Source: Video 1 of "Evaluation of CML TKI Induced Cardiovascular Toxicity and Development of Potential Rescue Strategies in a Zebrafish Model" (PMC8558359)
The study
The authors treat zebrafish embryos with tyrosine kinase inhibitors used or developed for chronic myeloid leukemia, from 2 to 4 days post fertilization (dpf), and examine morphology, blood circulation and vessel patterning at 4 dpf. Some embryos also receive anti-hypertensive drugs.

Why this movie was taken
It is the solvent control (DMSO, no inhibitor) for the live circulation videos. Live embryos were filmed with a Zeiss Axio Zoom.V16 stereo zoom microscope. This is a single panel in transmitted light and natural colour, showing part of the trunk. The study uses the Tg(kdrl:EGFP) line, with GFP in endothelial cells, but no fluorescence is shown here; the line is not stated for this video. No structures are labelled. Frame interval, playback speed and scale are not given, and no clock or scale bar is visible in the frames provided.

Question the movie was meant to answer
What is the state of blood circulation in the trunk of a solvent-treated embryo, and in which parts of the view, if any, is movement seen?

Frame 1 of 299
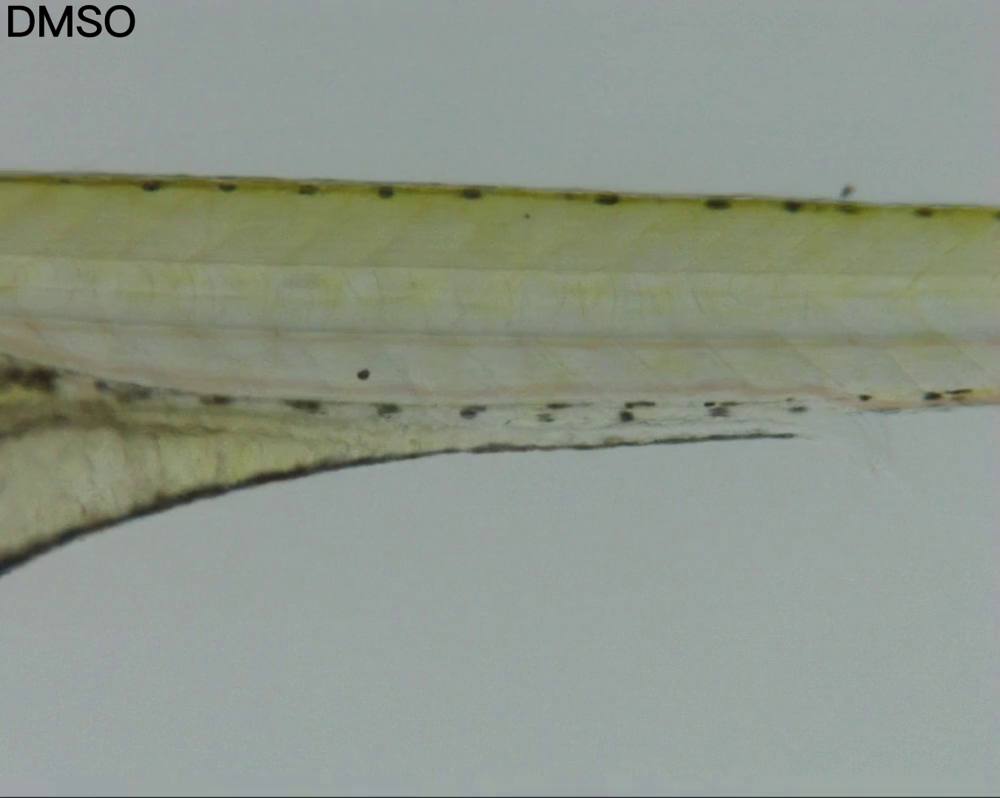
The system is a closed circulatory loop in the trunk of a larva, probably near 4 dpf. At this age the heart normally pumps red cells tailward through the dorsal aorta, and intersegmental vessels carry some of them up between the muscle blocks. The caudal and posterior cardinal veins then return blood toward the heart. In this side view the head lies toward the yolk, whose tapering extension runs beneath the gut to the vent region. The notochord forms the pale axial rod, with spinal cord and muscle above it, and faint slanting myosepta separate the segments.

Haemoglobin supplies natural contrast: a thin reddish line just under the notochord is probably the aorta, and a second, more ventral one is probably the cardinal vein, continuing past the vent as the caudal vein. Both trunk routes therefore seem to contain red cells, with no obvious pooled blood or swelling. The dark cells along the dorsal and ventral stripes are melanophores rather than blood.

DMSO is the solvent baseline against which inhibitor effects on heart output or vessels are judged. One frame shows filled vessels but not flow, since stalled red cells could tint a vessel too; later frames must show movement.

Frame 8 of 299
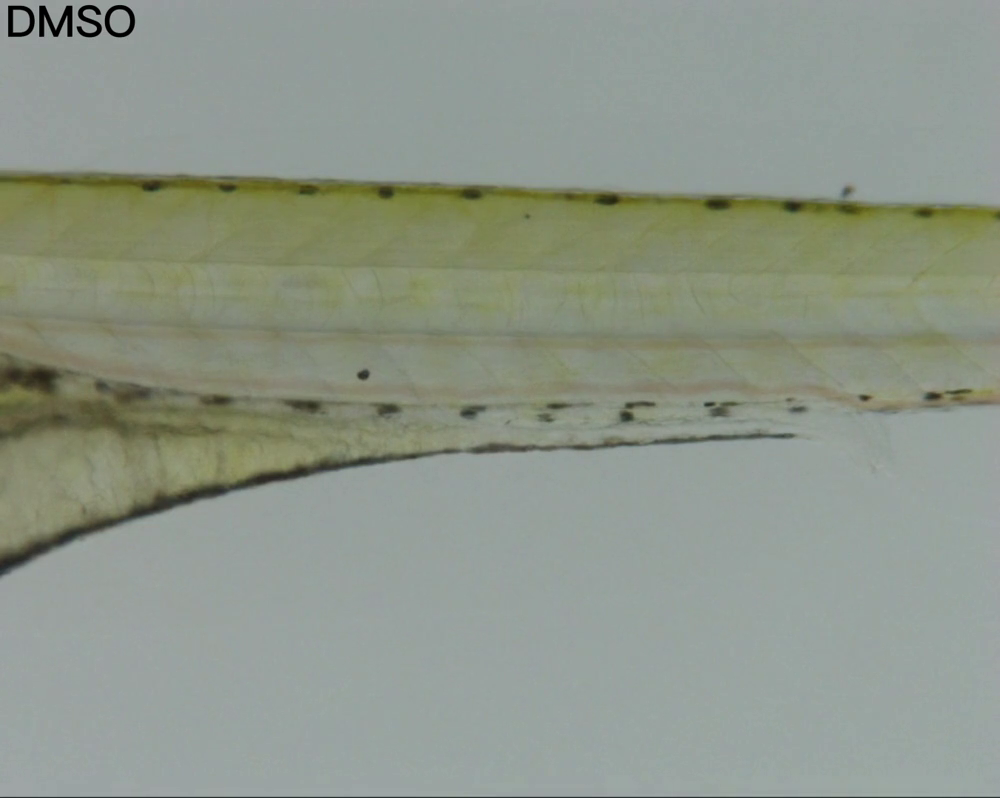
Blood is moving toward the heart in the main vein from the start. The fine pattern of denser and paler red-cell stretches in the caudal vein shifts headward by roughly a third of a segment from one fresh image to the next; only about one frame in three is a fresh image, so this interval holds just two such steps. Along the vein, brightness changes nearly four times as much as in the still muscle, as expected when red cells and plasma gaps pass through.

The presumed aorta also flickers more than static tissue, by about 1.6 times, which suggests moving cells, but so short a stretch does not establish their direction.

The muscle blocks, notochord and melanophores hold their positions, so the larva is not twitching and is probably anaesthetised. That still body means movement confined to the vessels can be credited to blood driven by the heart, which lies out of view.

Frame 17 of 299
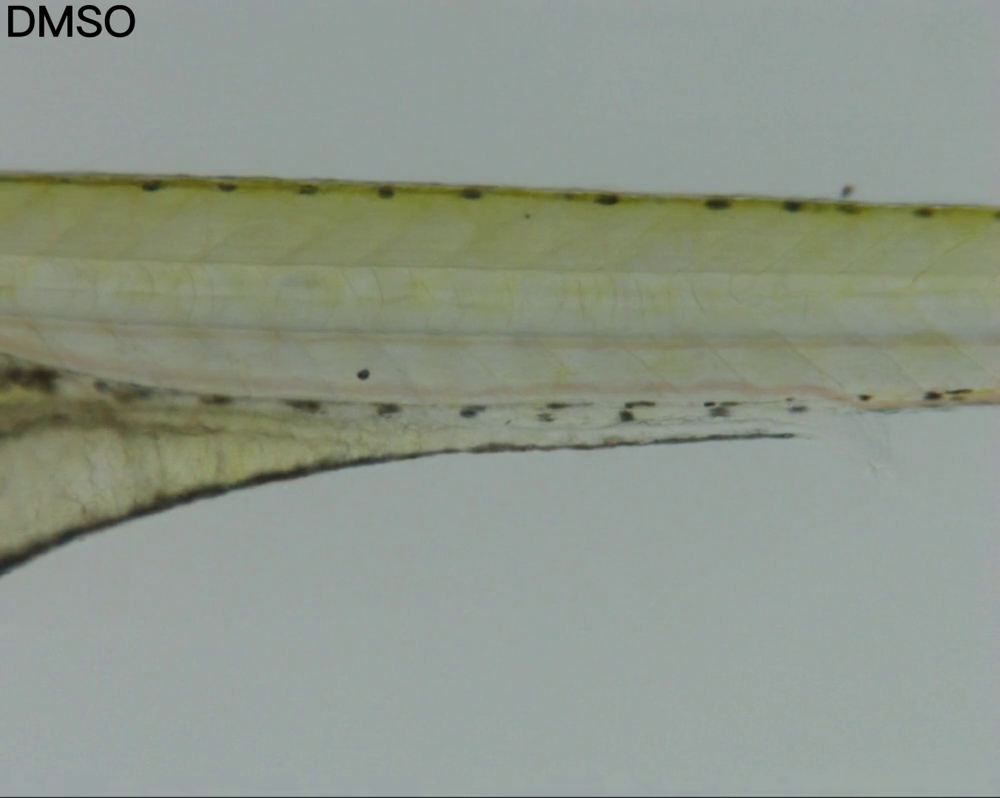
The caudal vein is carrying uneven blood toward the heart. A dense stretch of red cells enters the tailward part of the visible vein near frame 11 and moves headward, with a paler, plasma-rich stretch close behind it. In each fresh image the pattern advances about a quarter of a segment in the caudal vein and slightly more above the hind gut. A stalled column could not do this, so the vein is perfused. The denser and paler stretches probably arise where tail vessels with different red-cell loads join.

The presumed aorta keeps flickering about 1.5 times as strongly as static tissue, which fits arterial cells passing too fast or too closely packed to follow singly.

Several intersegmental vessels reveal themselves in the same way. Their red cells normally pass in single file and give little haemoglobin, so the vessels hardly show as red lines, but some of their thin paths between the muscle blocks flicker more than the muscle beside them.

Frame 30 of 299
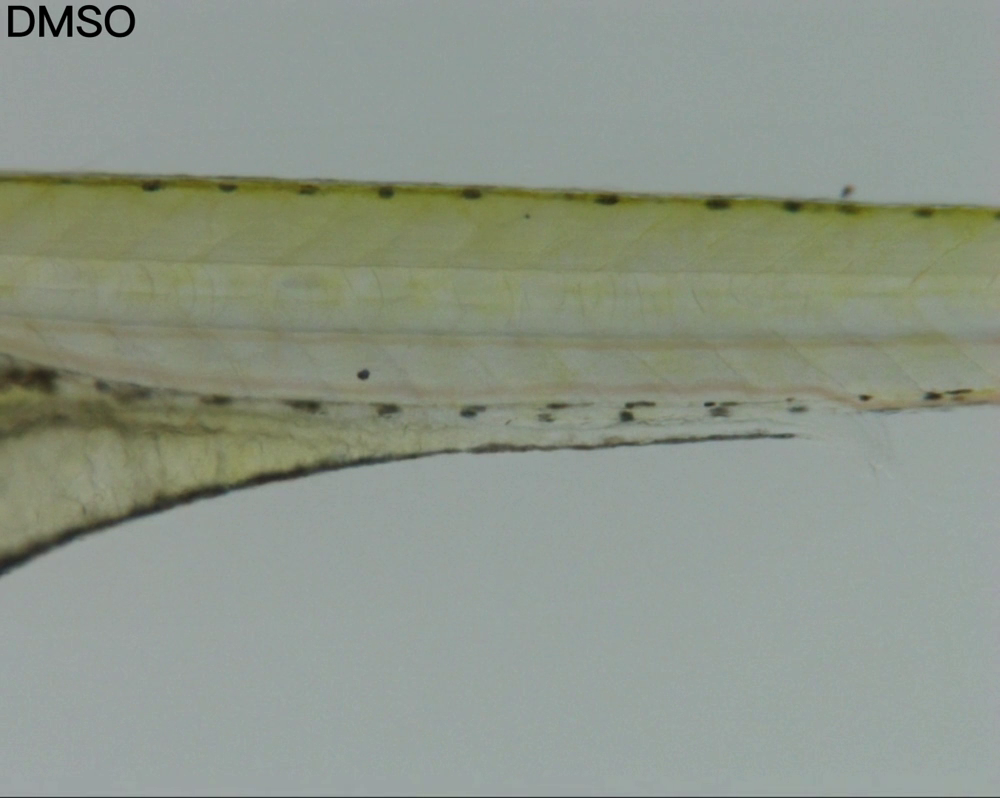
Venous return gathers speed on its way to the heart. In the caudal vein the red-cell pattern advances about 0.3 of a segment per fresh image, but above the hind gut it advances about 0.55. The vein probably speeds up because tributaries, such as venous intersegmental vessels, keep adding blood, or because the channel is narrower there. The vein steps ventrally over the vent, where the gut ends and the caudal vein can lie nearer the ventral edge. Blood passes this bend without building up behind it.

The faint slanting line beside the spinal cord behind the vent level is an intersegmental vessel carrying red cells. Its path flickers nearly twice as strongly as neighbouring muscle, which a pigmented myoseptum would not do. Other such vessels farther headward flicker more weakly, about 1.4 to 1.7 times the muscle.

The presumed aorta flickers to a similar degree, so arterial, segmental and venous parts of the trunk loop all show signs of passing cells.

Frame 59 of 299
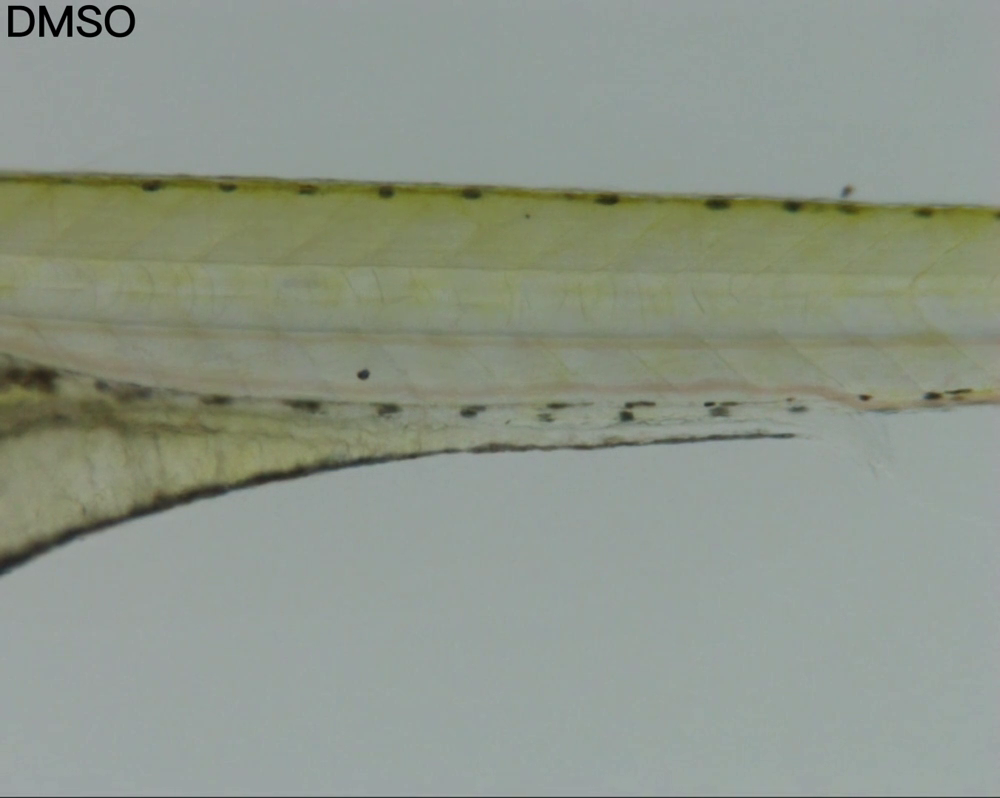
A dense group of red cells passes the bend at the vent and travels on toward the heart. It lies in the caudal vein just behind the bend at about frame 32, reaches the bend near frame 42, and is above the hind gut by frame 53, having moved a little over one segment in those last 11 frames. Paler, cell-poor blood travels ahead of it and behind it. The changes in tint near the bend are therefore blood content passing through, not a fault of the image.

The group keeps moving through the bend, so nothing suggests that the gut or the curve of the vessel holds blood back. Over the hind gut the pattern again runs faster, about 0.6 of a segment per fresh image.

The vein remains pinker than the presumed aorta, probably because it holds more red cells in the light path and because the notochord's dark lower edge masks some aortic colour. This does not mean weak arterial supply, since the aorta now flickers twice as strongly as static tissue.

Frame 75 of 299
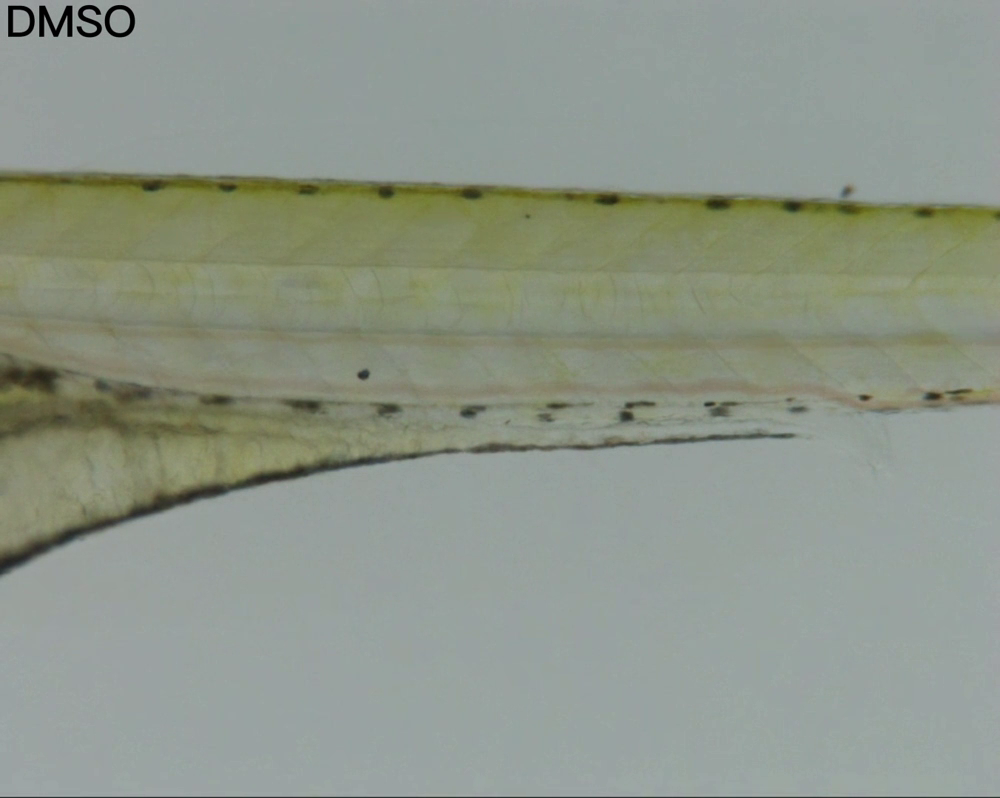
Venous blood keeps streaming toward the heart. Above the hind gut the red-cell pattern advances about 0.6 of a segment per fresh image, and it seems to go a little faster where the vein climbs over the yolk. In the caudal vein the shift is smaller, about 0.2 of a segment. The unevenness of the vein's tint travels headward, so it is not a column breaking into clumps.

The vessels show no rhythmic widening or regular beat that I can pick out. Each heartbeat normally stretches the larval aorta slightly and makes arterial cells surge, but fresh images arrive so sparsely that several beats may be blurred together. Absence of a visible pulse therefore says little about heart rate, while steady venous return says that the heart is pumping.

The muscle blocks and melanophores remain still, so the movement belongs to the blood. The presumed aorta continues to flicker about twice as strongly as static tissue.

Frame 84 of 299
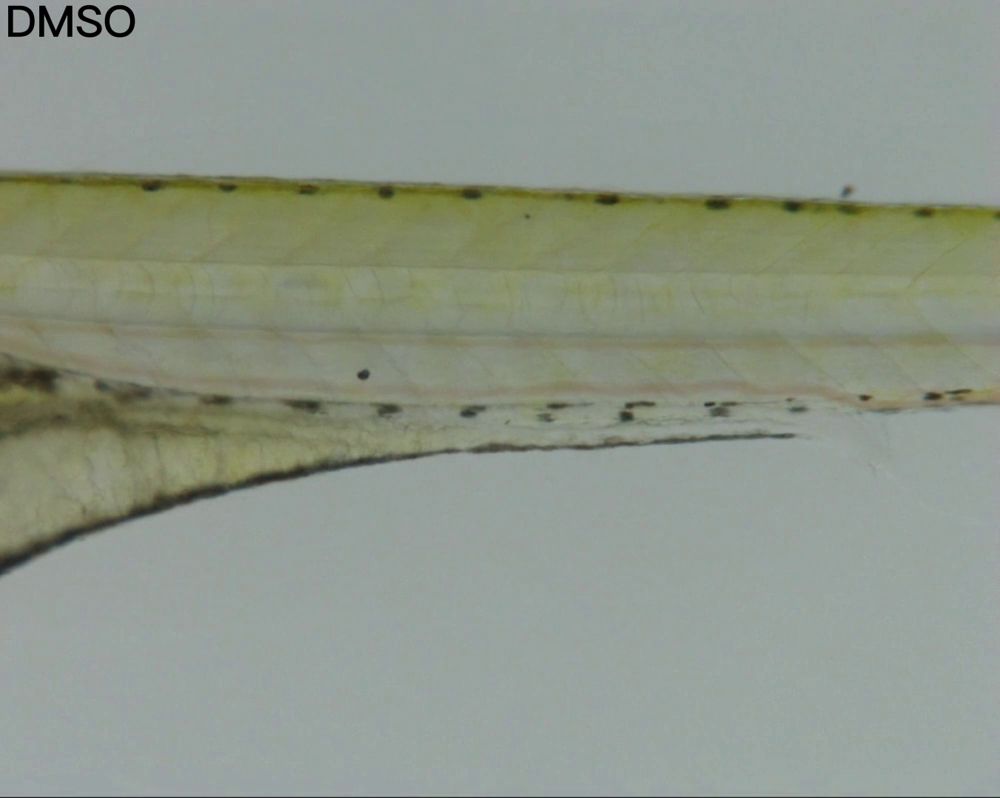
A paler, plasma-rich stretch enters the tailward end of the visible caudal vein near frame 77 and moves toward the vent bend at about 0.3 of a segment per fresh image. The water around the larva keeps a constant tint, so this pale stretch is a real dip in red-cell content. Above the hind gut the pattern advances about half a segment per fresh image, so the whole visible return route is carrying blood headward.

The gut is also beginning to move. The dark fold of its wall over the yolk starts to shift ventrally at about this time, by around one hundredth of a segment at first, while the muscle and melanophores beside it stay still. This is probably the beginning of a weak contraction of the gut muscle.

The lone dark spot between the two vessels is probably a melanophore on the flank. It stays fixed while blood streams past on both sides, so nothing suggests a clot or escaped blood.

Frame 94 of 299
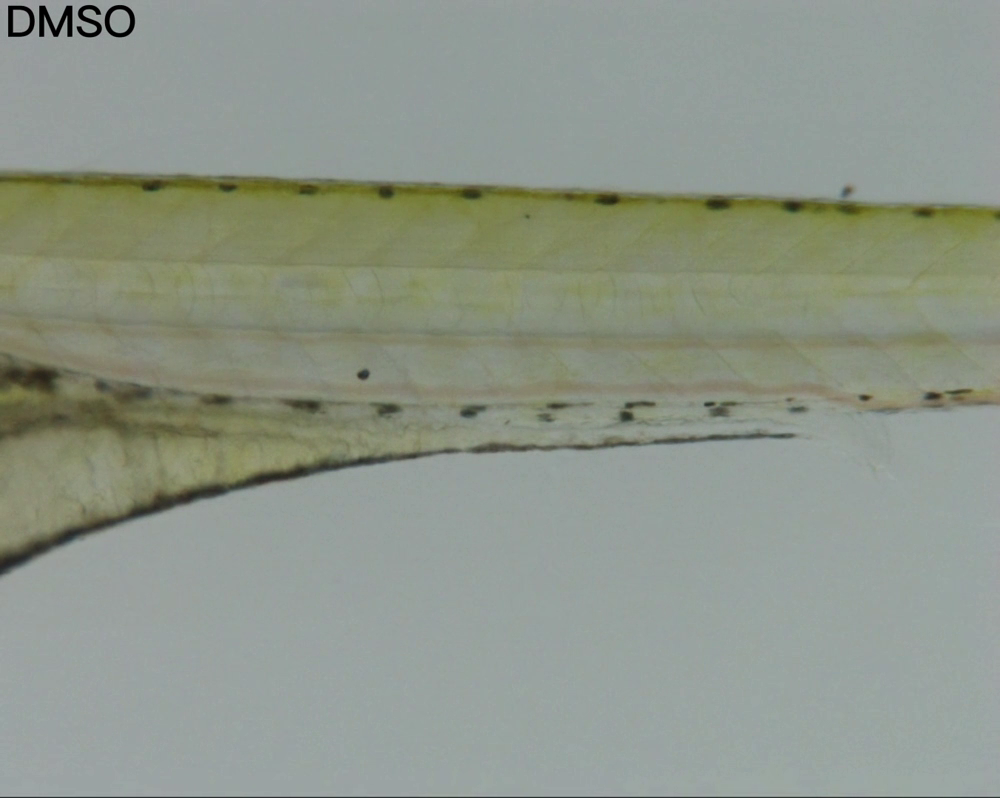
The gut wall is contracting while blood flows past it. The dark fold of the gut over the yolk sinks ventrally by about two hundredths of a segment between frames 77 and 94, and the body does not move with it. The change is too slow and too local to be a twitch of the larva, so it is probably weak gut motility; whether it travels along the gut is not yet clear. It does not visibly pinch the vein above, where red cells keep moving.

In the caudal vein the pale stretch reaches the bend at the vent near frame 90, still heading headward at about 0.3 of a segment per fresh image.

Reddish flecks also come and go in a short vertical path between the hind gut and the yolk extension, and along a line on the upper yolk. These are probably red cells in subintestinal vessels, whose vein normally carries blood in the same direction as the cardinal vein (PMC4689221). The yolk extension tapers smoothly, with no clear fluid-filled space around it, as expected with working heart output.

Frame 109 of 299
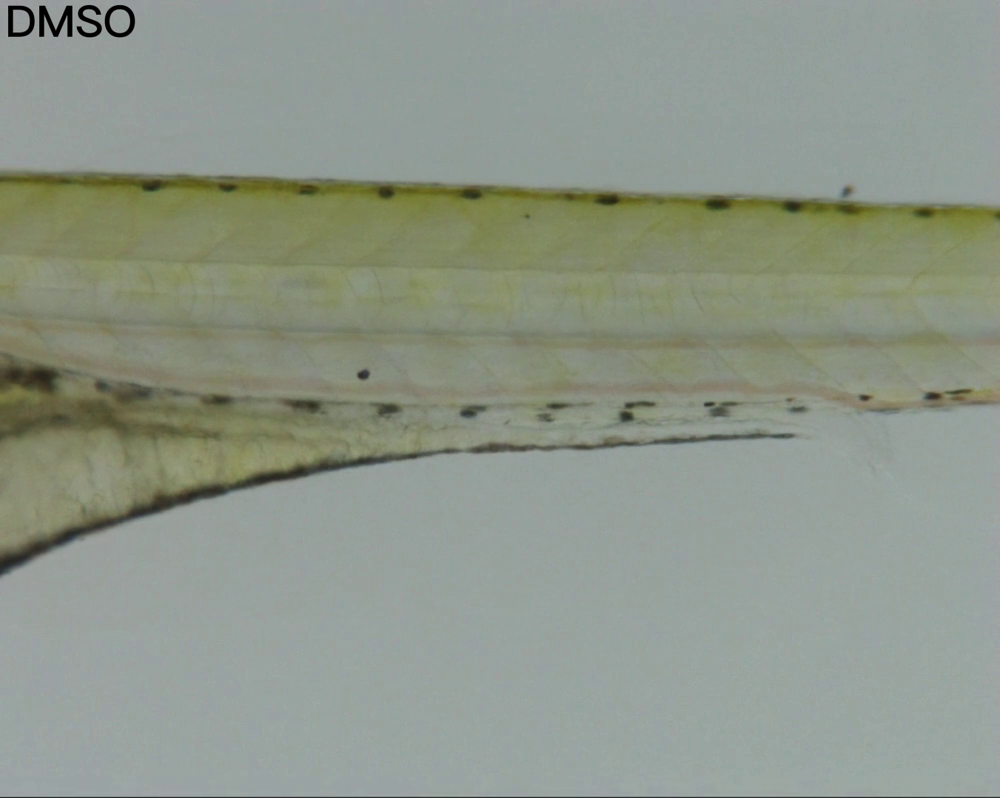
A new dense group of red cells arrives at the vent bend. It lies in the caudal vein behind the bend at about frame 100 and reaches the bend by frames 106 to 109, so the pinker tint there is a real group of cells passing toward the heart, following the paler blood seen just before. The pattern advances about 0.3 of a segment per fresh image in the caudal vein and about 0.7 above the hind gut.

Toward the head, the vein rises over the widening gut and yolk and runs nearer the aorta, as expected for the posterior cardinal vein on its way to the heart. The red-cell pattern travels along this climb too, at about 0.6 of a segment per fresh image, so the return route is open where the yolk is bulkiest.

In the presumed aorta the pattern moves faintly the other way, tailward, by about a third of a segment per fresh image. Opposite directions in the two vessels are what a working arterial and venous loop should show. The gut fold over the yolk continues to sink ventrally.

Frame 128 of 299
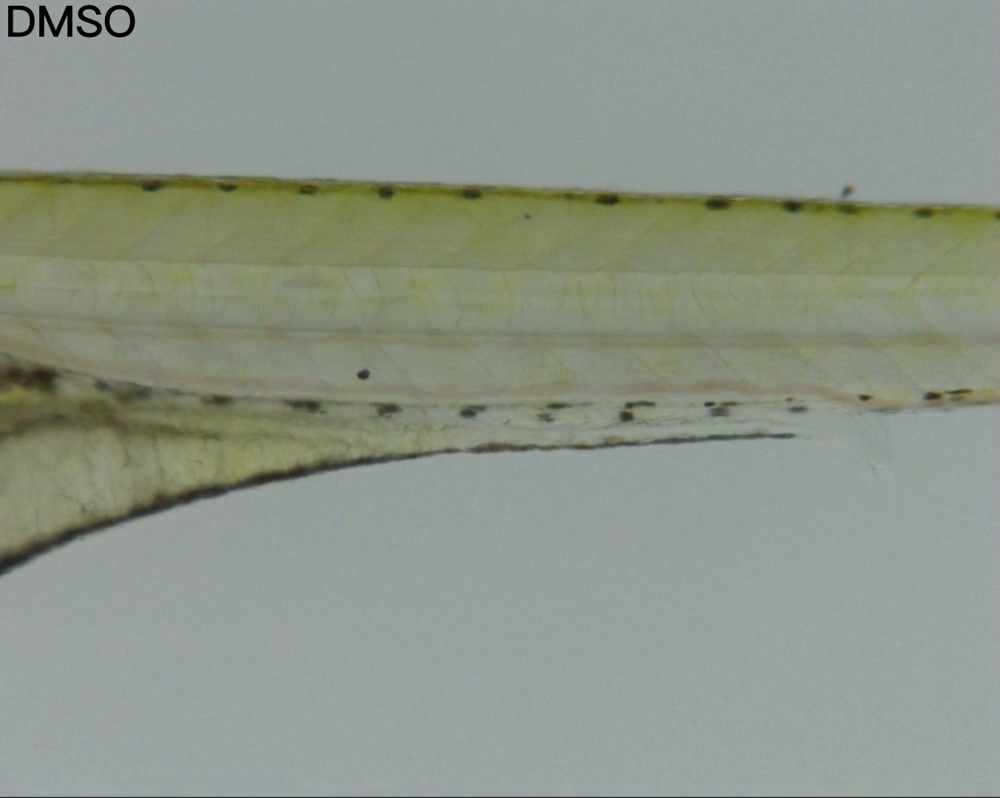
The dense group of red cells leaves the vent bend and runs headward over the hind gut. It is at the bend at frame 109, about one segment farther headward by frame 121, and nearly a segment beyond that by frame 128, so it quickens as it leaves the caudal vein. Paler blood follows it into the bend, which explains why the caudal vein there looks less pink by frame 128. The two tints are successive parts of one moving column, not accumulation followed by loss.

The presumed aorta shows a faint tailward drift of its pattern, about 0.4 of a segment per fresh image. It flickers twice as strongly as static tissue, and the intersegmental vessel beside the spinal cord flickers about 1.6 times as much as the muscle next to it, so segmental vessels are carrying cells as well.

The gut fold over the yolk keeps sinking and now lies around one twentieth of a segment below its earlier position, while the muscle above stays still. The solvent-treated larva therefore has brisk venous return together with slow gut movement.

